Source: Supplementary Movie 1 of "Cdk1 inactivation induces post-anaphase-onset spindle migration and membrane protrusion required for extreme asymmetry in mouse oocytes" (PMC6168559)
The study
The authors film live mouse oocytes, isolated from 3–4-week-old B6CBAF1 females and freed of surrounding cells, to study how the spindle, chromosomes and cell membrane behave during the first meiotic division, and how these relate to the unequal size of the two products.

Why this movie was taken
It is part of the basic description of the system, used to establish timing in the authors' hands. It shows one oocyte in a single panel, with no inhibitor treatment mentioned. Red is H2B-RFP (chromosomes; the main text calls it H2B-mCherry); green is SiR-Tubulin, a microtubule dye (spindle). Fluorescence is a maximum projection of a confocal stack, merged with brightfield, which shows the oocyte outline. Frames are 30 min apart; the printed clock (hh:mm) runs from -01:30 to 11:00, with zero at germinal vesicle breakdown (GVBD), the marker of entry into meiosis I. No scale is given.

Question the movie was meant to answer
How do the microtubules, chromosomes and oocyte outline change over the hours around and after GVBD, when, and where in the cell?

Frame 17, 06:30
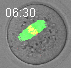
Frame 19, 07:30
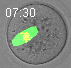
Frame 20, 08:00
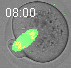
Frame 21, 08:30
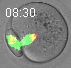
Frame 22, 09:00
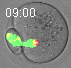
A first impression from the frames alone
The early polar body looks carved out of the former cell outline by retreat of the flanking cortex, rather than pushed out beyond it. Seen: by eye, the outermost surface of the 08:00 bulge lies close to where the round outline ran at 07:30. The new shape comes mainly from the shoulders beside the spindle moving inward, while the far side of the oocyte shifts slightly away from the bulge. The spindle centre moves little along the direction in which the body withdraws. Known: actomyosin and falling Cdk1 activity are linked to polar-body protrusion, and the zona limits outward expansion. Inference: part of the apparent outward spindle movement at anaphase may be the cell body being displaced inward around a spindle braced near the zona. This would change what 'protrusion' and 'migration' mean mechanically. Thirty-minute sampling and possible stage drift limit confidence.

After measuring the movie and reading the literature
Egg body backs away as polar body forms
In five of five mouse eggs, the tip of the forming polar body ended at or only slightly beyond the old cell edge while the flanks and far side of the egg shifted away from it, so part of the apparent outward push depends on the reference point.

Untested first: no inhibitor, zona-free or non-dividing control movie was measured, so this report concerns geometry, not cause.

A polar body is usually drawn as a bump pushed out from a round egg. The first reader suspected that the bump stays near the old edge while the rest withdraws. The pixels agree. Between 07:30 and 08:00 the tip moves 1 px or less beyond the former outline, both flanks move in by about 6 px, and the far side shifts 2.3 px away after hours of stillness. The surroundings do not shift.

The pattern occurs in 5 of 5 untreated oocytes. The tip stays within 1 px in Movies 1 and 6, and ends 2-6 px beyond in Movies 2, 3 and 7, while flanks retreat about 6-14 px and the rear 2-12 px. Movie 6 has no working outside reference, and the zona match in Movie 3 is weak. A true outward part therefore exists in three oocytes; flank retreat is the larger part in all five.

The mechanical reading is only partly supported. The paper measures migration as distance from the lagging spindle pole to the posterior membrane, from anaphase onset. In four oocytes that distance grew by 10.5-17.0 px, of which retreat of the rear supplied 11, 36, 37 and 50%. At least half is thus genuine spindle motion: the authors' phase of migration stands, but its size includes body displacement. The share is larger if one starts at the last metaphase frame, since the lagging pole first moves inward in three of four.

A spindle braced near the zona is not general. In Movies 3 and 7 both poles and the chromosomes jump inward at the first bulge frame (leading pole 9.1 and 6.0 px). In Movies 2 and 6 they do not, and the leading pole changes by only -1.1 and +2.2 px. My earlier idea of a universal recoil is withdrawn.

The source paper gives part of this: it reports a 5.3 µm shortening of the egg and counts it toward protrusion height, and its panels show the flank retreat. It measures everything relative to the cell, as does the same group's later paper. Six searches found no zona-referenced separation of tip, flank and rear.

Contraction of flanking cortex, spindle elongation and limited room beneath the zona all remain possible. The decisive test is 1-min, three-dimensional, zona-registered tracking of tip, flanks, rear and both poles, with and without zona and with ROCK inhibition.

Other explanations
1. Stage or crop drift: unlikely in Movies 1, 2, 7 (zona within 1-2 px); Movie 3 registration is weaker (correlation 0.3-0.4 later, one outlier); not excluded by measurement in Movie 6. A rigid shift cannot make flanks and tip move differently. About 4% for the whole pattern, more for the rear shift in Movie 6 alone.

2. Outpocketing beyond a stationary outline (Fig. 1e schematic): not met in 5 of 5, though a true outward part of 2-6 px remains in 3 of 5. Under 5% as sole account.

3. Tip blocked by the zona, body pushed off: fits Movie 1. Against: in Movies 3 and 7 the body leaves while the tip reads inside the old edge (about 23 against 28; 38.5 against 40.5), but those pale-tip readings are weak. About 25-30%.

4. Contraction of flanking cortex or early furrow: fits shoulders moving more than the rear; untested. About 25-30%.

5. Rolling or out-of-plane motion in one brightfield plane and a projection: may alter magnitudes, especially Movie 3, which deforms. Unlikely to give the same sign five times.

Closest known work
Nearest: PMC6168559 (source; opened). Same: bulge starts at anaphase onset and the egg's long diameter shortens, contributing to height. Differs: all distances are cell-relative.

PMC7341875 (same group, Nampt, 2020; opened by keyword passages). Same posterior-membrane measure; less distance in the first 5 min after onset, and a directionless 3D speed peak. No zona reference in passages read.

PMC3179692 (second polar body, 2011; opened by keyword passages). Cap protrusion plus shoulder furrows; meiosis II, zona removed.

PMC8448345, PMC3690527, PMC7760350: search listings only, not opened.

Left as new after six searches: separating tip, flank and far-cortex motion against the zona, and the resulting 11-50% rear share in four oocytes. Flank retreat itself is not new.

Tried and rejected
Withdrawn after rechecking: 'inward recoil in all four fast movies'. Chromosome means move -10.5 (Movie 3), -8.6 (Movie 7), -0.1 (Movie 2), and no chromosome label exists in Movie 6, where the midpoint changes +0.4 at onset and later drifts from 4.6 to 1.0; only 2 of 4 support it. Movie 2's midpoint change of -6.4 is mostly the lagging pole, with MAP7 background in the mask. Also withdrawn: that rear motion explains most of the migration; from onset it is 11-50%.

Failed methods: automatic whole-cell segmentation; first Movie 7 spindle mask (14); rear-arc check in Movie 3, which locked onto granules and went the opposite way (38), replaced by the outermost-edge reading (43); Movie 6 neighbour registration (22). The rear-arc check in Movies 2, 6 and 7 agrees in sign. Movie 29 was opened in place of the intended Y-27632 Movie 28.

